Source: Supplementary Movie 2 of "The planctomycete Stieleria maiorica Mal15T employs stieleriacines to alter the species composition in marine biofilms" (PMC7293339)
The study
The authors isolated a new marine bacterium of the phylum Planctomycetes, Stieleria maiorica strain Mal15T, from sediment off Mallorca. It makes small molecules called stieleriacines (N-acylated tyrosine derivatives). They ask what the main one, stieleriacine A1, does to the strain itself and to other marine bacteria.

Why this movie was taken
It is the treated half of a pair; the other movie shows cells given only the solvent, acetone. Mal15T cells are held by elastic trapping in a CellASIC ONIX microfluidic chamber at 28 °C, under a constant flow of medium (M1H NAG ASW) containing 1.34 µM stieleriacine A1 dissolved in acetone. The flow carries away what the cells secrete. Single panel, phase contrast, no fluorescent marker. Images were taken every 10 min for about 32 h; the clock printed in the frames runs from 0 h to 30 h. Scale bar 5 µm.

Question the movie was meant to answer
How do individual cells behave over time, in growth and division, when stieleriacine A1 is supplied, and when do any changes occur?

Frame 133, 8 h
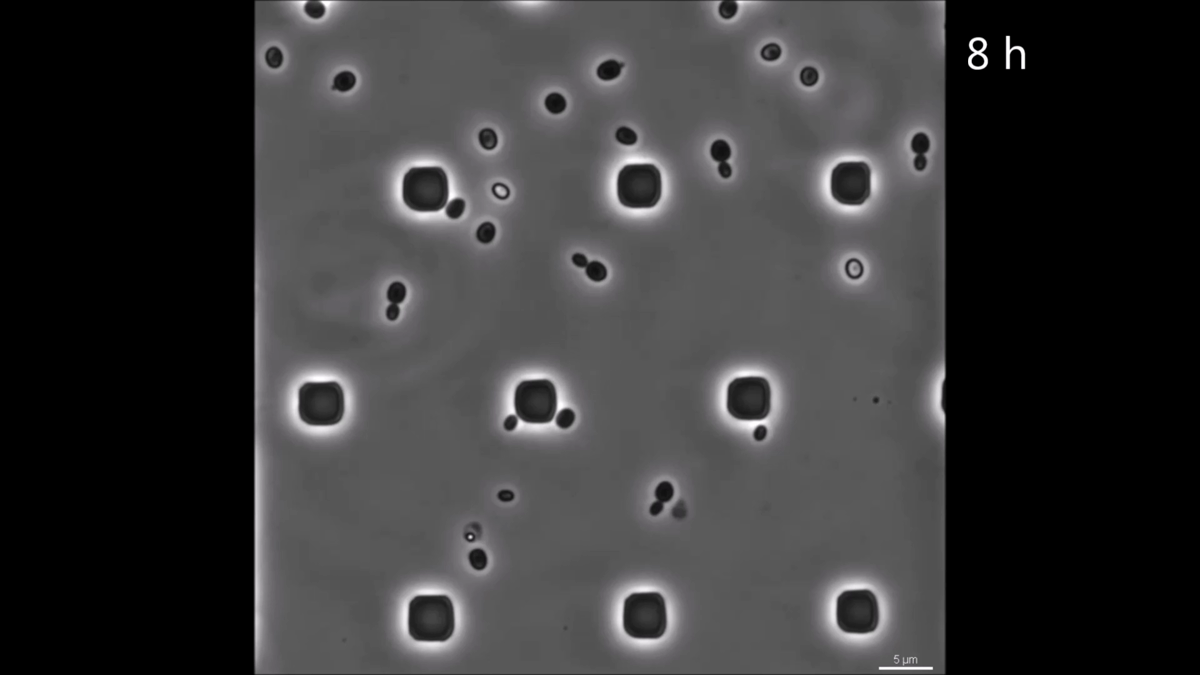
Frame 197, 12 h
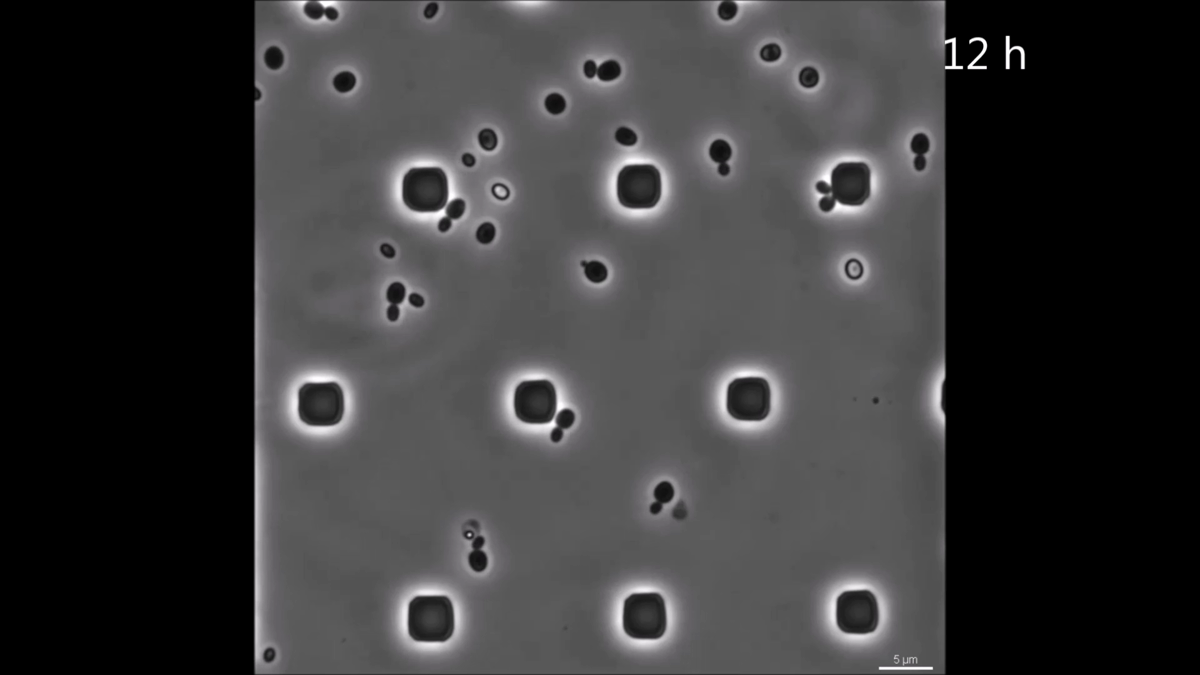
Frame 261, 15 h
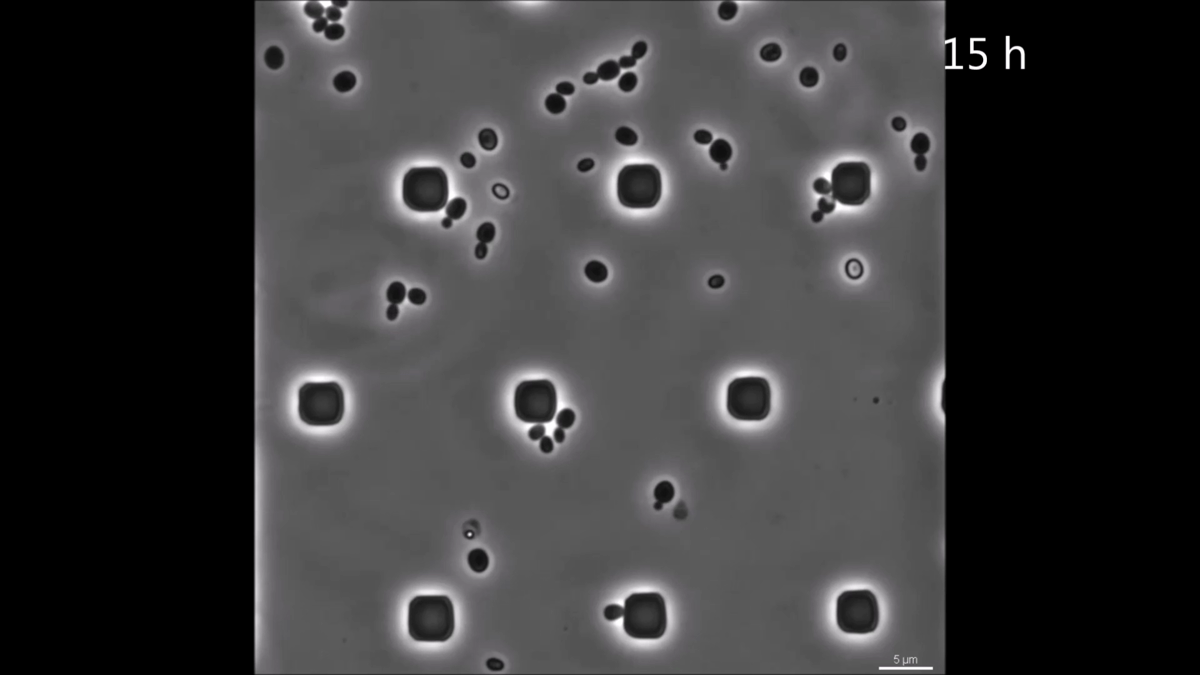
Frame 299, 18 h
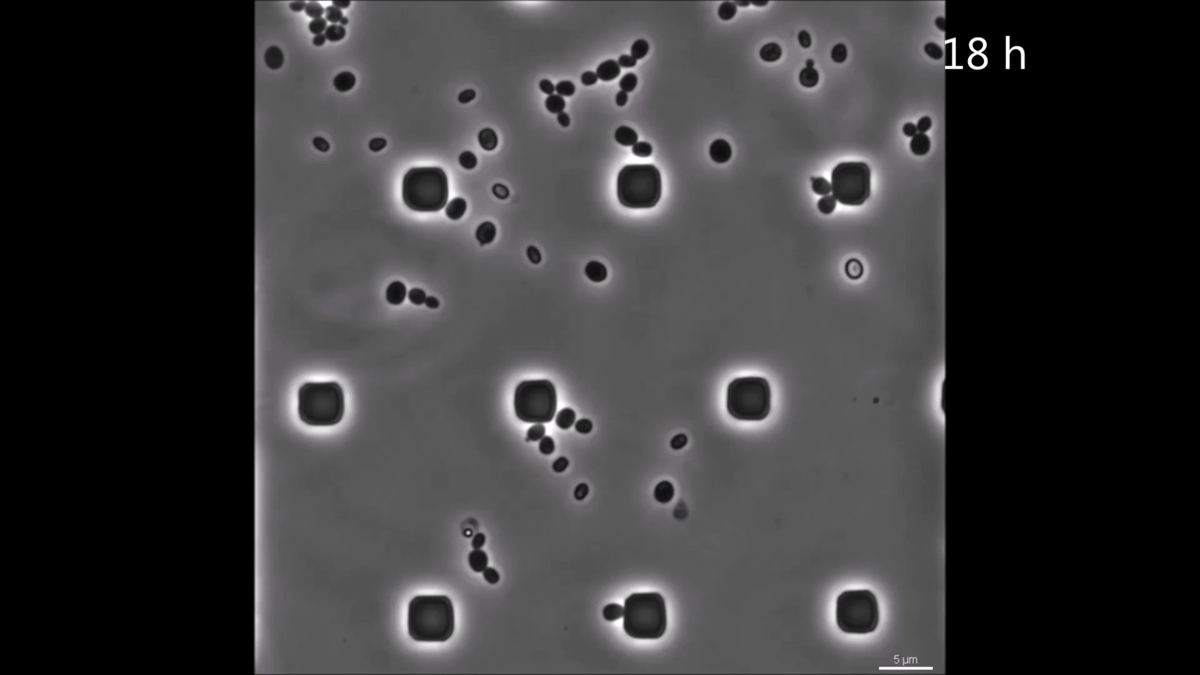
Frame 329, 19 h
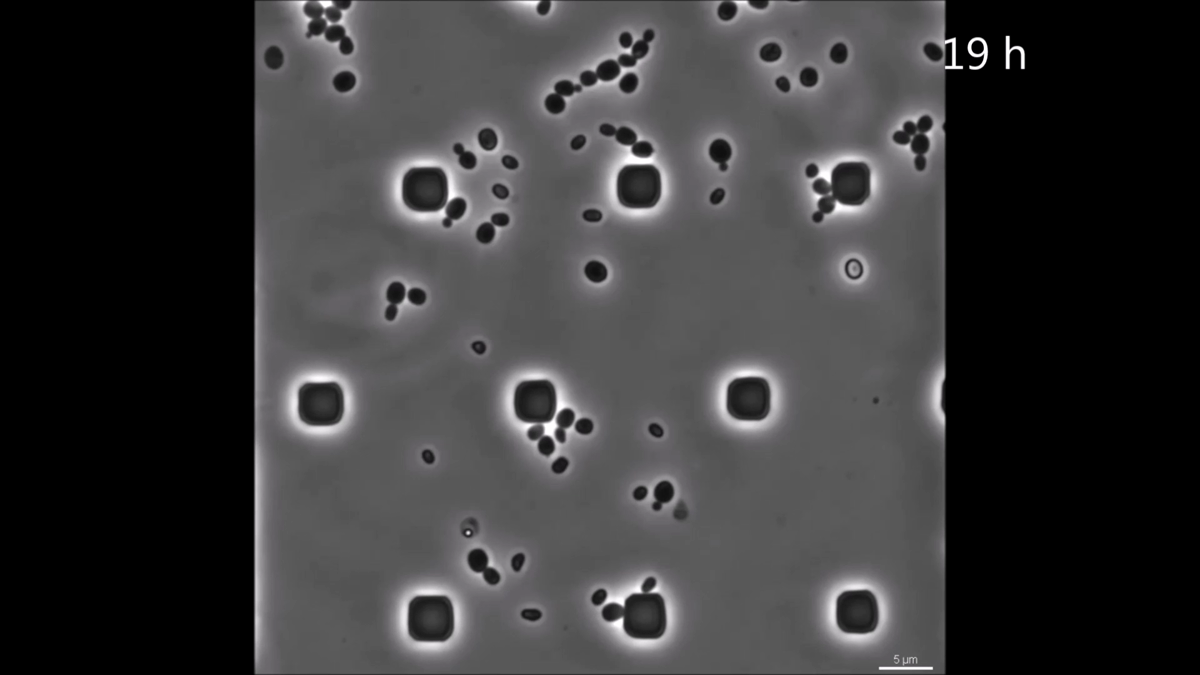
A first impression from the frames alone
Settlement looks contagious: posts with residents recruit, empty posts are visited but not kept. Small free cells are seen at the middle-row right-hand post in sampled frames near 8, 9, 21, 24, 29 and 30 h, yet no resident is established. The middle-row left-hand post is likewise visited and left. Posts with a founder or an early settler build clusters, and new residents on the open floor lie beside existing cells. The chamber and material are the same, so residents may condition the surface with matrix or fimbriae, or offer cell-to-cell adhesion (inference). Simple proximity to where daughters are born and local flow could also explain it.

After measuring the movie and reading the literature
Free cells stay more often beside settled neighbours
In two chambers of a budding marine bacterium, free young cells that touched a settled cell on the floor stayed an hour or more in 34 of 276 sightings against 6 of 1071 when alone, but bare pillars were colonised too and some of the stayers may be the neighbour's own daughters.

Stieleria mothers sit still and bud off motile daughters. The first reader saw daughters visit some pillars without staying while clusters grew around residents, and proposed that residents make posts attractive.

What these movies cannot test comes first: adhesion against mechanical lodging, flow, and full lineage at 10-minute sampling. The one inert control, contact with phase-bright cells, is too small (0/8 against 34/268, p=0.6).

The post claim fails in the treated movie. Visits to the middle-right pillar are real and brief, but three bare pillars were colonised, at frames 160, 205 and 443. Arrivals touching no cell stayed 3/36 at empty and 3/42 at occupied pillars. Three pillars kept 0 of 19 visits, which has a chance of 0.19. The control leans the reader's way (0/49 against 4/18), from few pillars, with one bare pillar colonised outside that count.

A finer pattern holds. On the floor, arrivals touching a resident stayed at least an hour in 23/142 cases (treated) and 11/134 (control), against 1/621 and 5/450 when isolated. Excluding arrivals near a recently lost bud or settled cell leaves 10/57 against 0/408 and 6/84 against 2/333. At pillars, touching gives 6/9 in the treated movie but only 3/15 in the control, not significant there.

Several measurements go against a strong reading. Isolated settling is rare, not absent: six cells drift in and halt alone. Of eight touching settlers that passed my first locality filter, I call five clean by eye; against all isolated arrivals these give p=0.002 treated but 0.24 in the control. The strictest filter leaves nothing in the control (0/20 against 0/131). Six of 14 filtered settlers stood near but not within 8 px of a resident, and touching against near is weak (p=0.047 and 0.16). Transients are not enriched at residents in the treated movie (5.5% against 7.8%) but slightly in the control (13% against 8%). Most touching arrivals (242/276) do not stay.

So contact-linked staying is seen in two fields; capture of cells from elsewhere is likely but rests on five events; glue is inferred from the rosettes and matrix of Supplementary Fig. 4. The drug is not needed for the main count.

The source uses this experiment for lag and division times only (Fig. 3; Supplementary Table 2). Neighbour-assisted attachment is known in Pseudomonas and recruitment in Bacillus. What is left as new is the single-cell count in a planctomycete: a new case of a known kind.

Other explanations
(a) Own daughters staying or pivoting beside the mother. For: 3 of 8 first-filter settlers are ambiguous (frame 277 follows loss of a bud from the touched resident two images earlier); control not significant on clean ones. Against: treated clean 3/53 against 1/621, p=0.002; effect survives bud-loss filters to 130 px in both movies. ~30% as main cause.
(b) Mechanical lodging or flow shelter between cell, wall and ceiling. For: bare posts catch cells, isolated cells also halt, cells are elastically trapped. Against: the newcomers sit on different sides of residents (angles listed). Inert control too small (0/8). ~30%.
(c) Whole-post conditioning by residents. For: control 0/49 against 4/18. Against: treated 3/36 against 3/42, three bare posts colonised. ~10%.
(d) Chance for the never-kept posts: 0/19, probability 0.19. Sufficient.
(e) Snapshots over-sample stuck cells. For: control transients slightly enriched (13% against 8%). Against: treated not (5.5% against 7.8%). ~10%.
(f) Tracking error: flickering phase-bright cell removed; galleries show whole cells arriving.

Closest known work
Nearest: PMC7042694 (P. aeruginosa PAO1/PA14, opened at matching passages): attached cells' exopolysaccharide can help spatial neighbours attach. Same idea; differs in phylum, lineage-level analysis and a known molecule.
PMC7293339 (source, opened): same strain; static rosettes, matrix, motile daughters; no settlement kinetics.
PMC7717043 (Stieleria varia, opened at matching passages): S. maiorica has sessile mothers and swarming daughters, larger aggregates, matrix or fimbriae, no holdfast seen.
PMC7912878 (B. thuringiensis, opened at matching passages): planktonic cells recruited into a pellicle, bulk.
PMC7568532 (Caulobacter, opened at matching passages): rosettes speculated to form by collision, 'visual evidence is lacking'.
PMC7716846, PMC7716919 (search text only): planctomycete rosettes.
Left as new: single-cell counts of staying with and without contact in a planctomycete, and a few directly seen captures.

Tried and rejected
Rejected: empty posts never kept (three colonised). Resident-conditioned posts as a rule. Need for the drug (control repeats the main count). My own earlier claim that isolated arrivals never settle: the 45 px filter had removed 6 real isolated settlers that drifted in. First post zones (8 and 30 px) misfiled two founders, so zones were reset to 14 px and founders checked by eye. Inert-cell control uninformative (0/8). Strict 90 px filter empty in the control (0/20 against 0/131). Not run: flow measurement, clustering of tests by resident or post (the 8 touching first-filter settlers are on 8 different residents), staining.

